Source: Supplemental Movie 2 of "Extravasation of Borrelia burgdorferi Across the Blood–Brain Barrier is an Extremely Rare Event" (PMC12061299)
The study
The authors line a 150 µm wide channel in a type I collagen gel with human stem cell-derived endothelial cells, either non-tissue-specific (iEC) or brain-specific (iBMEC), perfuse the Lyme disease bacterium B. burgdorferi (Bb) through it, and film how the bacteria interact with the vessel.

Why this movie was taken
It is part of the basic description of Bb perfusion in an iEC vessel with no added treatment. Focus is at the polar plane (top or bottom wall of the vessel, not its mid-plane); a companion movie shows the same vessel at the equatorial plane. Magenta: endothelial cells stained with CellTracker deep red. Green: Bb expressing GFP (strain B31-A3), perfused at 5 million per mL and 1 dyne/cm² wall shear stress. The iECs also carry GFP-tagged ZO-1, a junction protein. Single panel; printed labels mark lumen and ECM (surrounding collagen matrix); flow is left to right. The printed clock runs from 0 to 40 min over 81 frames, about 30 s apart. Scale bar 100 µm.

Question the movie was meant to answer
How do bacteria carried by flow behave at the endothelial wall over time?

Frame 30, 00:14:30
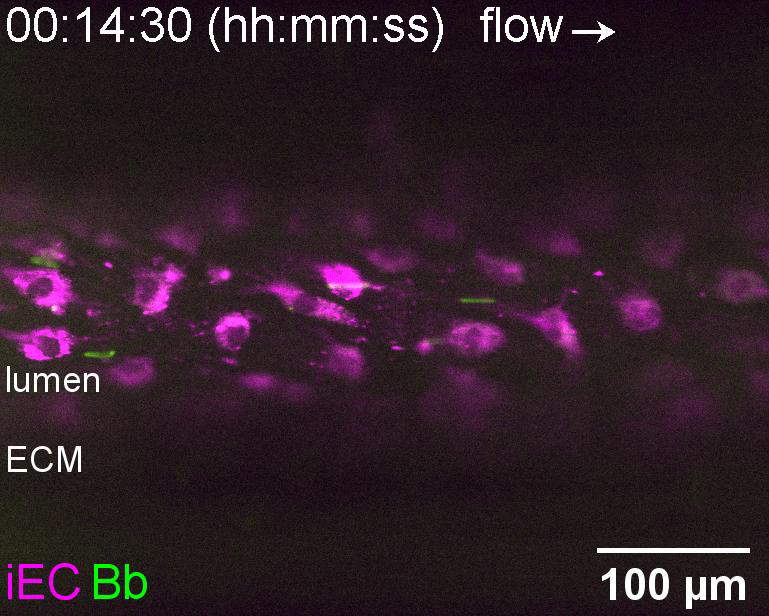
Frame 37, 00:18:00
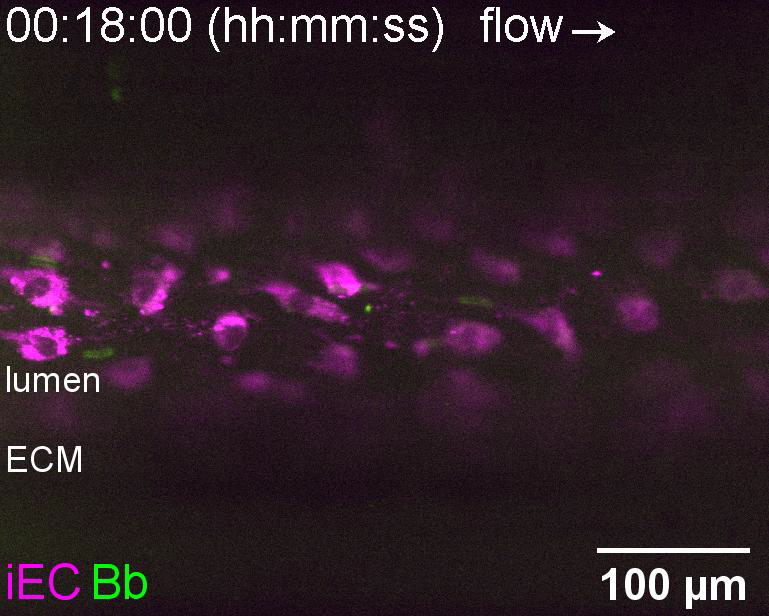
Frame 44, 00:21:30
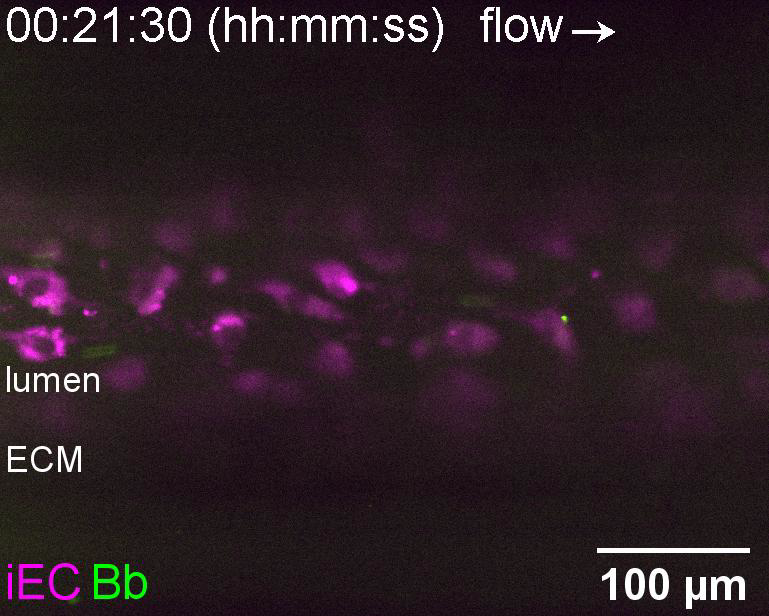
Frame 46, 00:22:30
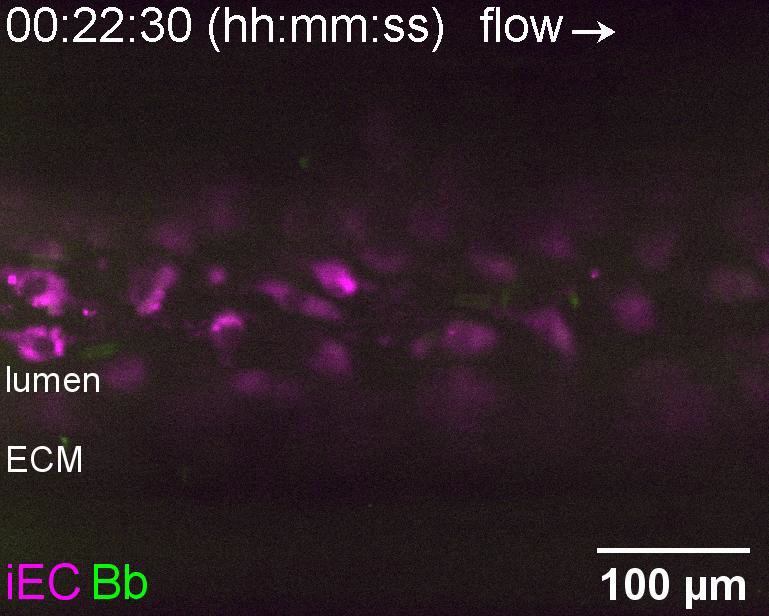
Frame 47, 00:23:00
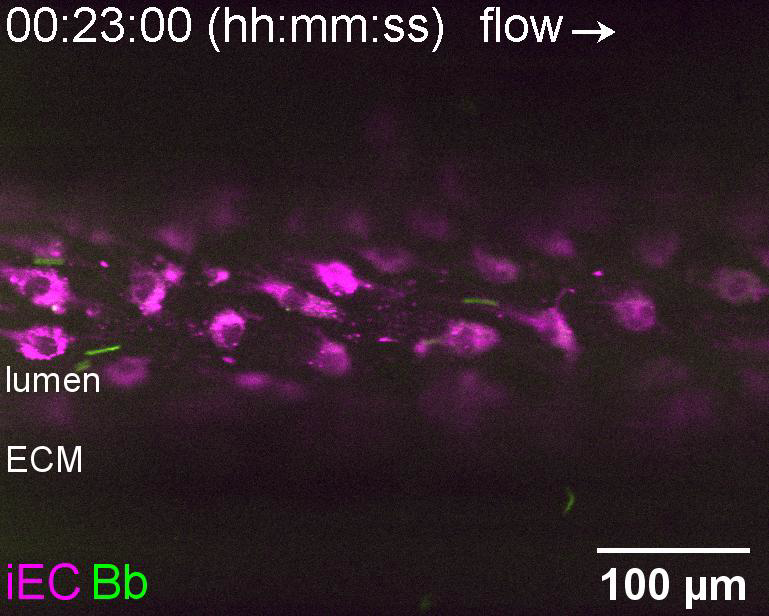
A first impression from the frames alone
Sharp visitors during the focus drift may be bacteria just beneath the endothelium. Seen: from about 15 to 22 min the cells and anchored bacteria blur together, yet sharp, wavy or compact bacteria appear briefly within the vessel outline (16, 18, 19 and 21.5 min). They lie at another depth. The side-wall cells look more blurred in this period, and sharper than at the start after about 30 min when flow streaks also appear. Inference: the plane probably drifted outward into collagen in the middle of the movie and moved lumenward later. The sharp visitors would then be motile spirochetes directly under the cell layer, which the notes had treated as wall contacts. This is a possible subendothelial population close to the exit step.

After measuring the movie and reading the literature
Focus drift reveals bacteria already outside the vessel
Halfway through this film the focus slips a few micrometres out of the vessel wall into the collagen, and the seven sharp bacteria then seen over the blurred vessel are most likely Lyme spirochetes already in the gel outside it; nothing shows that they form a special group under the cell layer.

Does a sharp bacterium over the vessel in a polar view touch the inner wall, or is it already outside? The decisive test, a z-stack with a wall marker, does not exist here. The drifting focus gives a partial answer.

Between about 15 and 22.5 minutes the pole cells lose more than half their sharpness, and two of two anchored bacteria broaden from 2-2.6 µm to 7.9 µm. Sharpness returns abruptly at frame 47, as a refocus would do. During the blur, seven bright bacteria appear inside the outline, each in one frame (33, 37, 38, 39, 40, 42, 44). All seven are 1.9-3.5 µm across, so they are probably at another depth.

The tube's curvature gives the direction. A plane moving into the lumen brings flank cells into focus; one moving out loses them first. From frame 20 to 46 the flanks blur first; after 47 best focus climbs them. The first reader's direction is right. The cue of late flow streaks is weak, because streaks also vary in the equatorial companion.

Axial visitors appear in 5 of 16 outward frames, 0 of 28 pole-focused frames and 0 of 20 late inward frames. Against this, they appear in 3 of 16 opening frames, when the plane was slightly inward, which is no different from the drift (p=0.69). So such visitors are not unique to the drift, and luminal contact stays possible for some, most of all frame 33.

For most of the seven the collagen side remains the best account (about 80%, inferred). The stronger claim, a subendothelial population near the exit step, is not supported. Similar bacteria lie beside the vessel; 7 of 14 bright events fall inside the outline, which covers 40% of the area (p=0.31); 5 of 14 lie near the axis (p=0.10). The plane seems about 3 µm out at frame 33 and 9 µm or more at 42-46, uncertain about two-fold. Nothing dwells. How they left, or whether they came through this wall, is untested.

The paper already establishes bacteria in the gel: Figure 2, Figure S7, and movies S1, S4, S5 and S7. The authors classified crossings at the equatorial plane, so those counts are not affected. The figure from this movie uses 0 and 6.5 minutes only. What is left is a small caution about this one movie: in a polar view, a bacterium over the vessel may be outside it.

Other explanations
(1) Brief luminal wall contacts. For: the early visitors at frames 6, 7 and 12, with the plane slightly inward, show that sharp single-frame objects also occur outside the drift; frame 7 may be a shifted wall bacterium, and frame 6 is straight and oblique. Against, for frames 33-44: luminal-face bacteria are 4-8 µm wide then. About 12%; most plausible for frame 33, when blur was mildest.
(2) Plane drifted into the lumen. Flank cells would sharpen as they do after frame 47; they blur first. About 3%. Lack of streaks is weak evidence, because streak visibility in S1 also changes several-fold.
(3) Distinct subendothelial pool. Core excess 5 of 14 not significant; no dwelling; growing depth. About 12%.
(4) Noise, bleaching, debris. Peaks 75-193 grey levels, spirochete shapes, sharpness restored at 47; under 5%.
(5) Gel bacteria that entered elsewhere than through this wall: not excluded and not exclusive. Outside the outline I count 35 bright objects in 81 frames, about 0.85 per mm per snapshot, against a mean below 0.2 per mm at 3 h in Fig S7b. Plane, area and counting method differ, so this is a caution only.

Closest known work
Nearest: PMC12061299 (source, opened): same system, ECM bacteria and post-exit movement at the equator. What is left as new: only that S2's focus drift shows seven such bacteria beneath the pole.
PMC4686178 (Kumar 2015, passages opened): extravasated GFP Bb in joint-proximal mouse tissue by spinning-disk intravital imaging; same kind, in vivo at 24 h.
PMC12546650 (Strnad 2025, passages opened): volume EM with Bb between pericyte and endothelium of a skin capillary; a true subendothelial location, in fixed tissue early after deposition in skin.
PMC2542414 and PMC11792520: abstracts only, not opened.

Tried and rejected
Went against my reading: frames 1-16 have 3 axial visitors in 16 frames with the plane slightly inward, so visitors are not exclusive to the outward drift. At threshold 40, single axial objects also appear near pole focus (1 of 28) and late (3 of 20). Core share of events is not significant at any threshold (p 0.08-0.13).
First detector (708 events) was dominated by wobble of anchored bacteria; replaced by a neighbour-maximum filter with visual review; two anchored bacteria at frame 1 were then removed.
Orientation across flow dropped as a stand-alone argument: cross-flow bacteria also occur at frames 6-12, and 4 of 7 visitors are not clearly cross-flow.
Flow streaks as a focus indicator: confounded by flow changes in S1.
Two depth-rate estimates disagree about two-fold (0.31 µm per frame fitted; about 0.65 from two row bins).
iBMEC control by automatic ECM counting failed: 67 detections, those listed being wall displacement.
A persistent green spot near the lower wall of S1 could not be identified as a bacterium. One script failed on syntax.

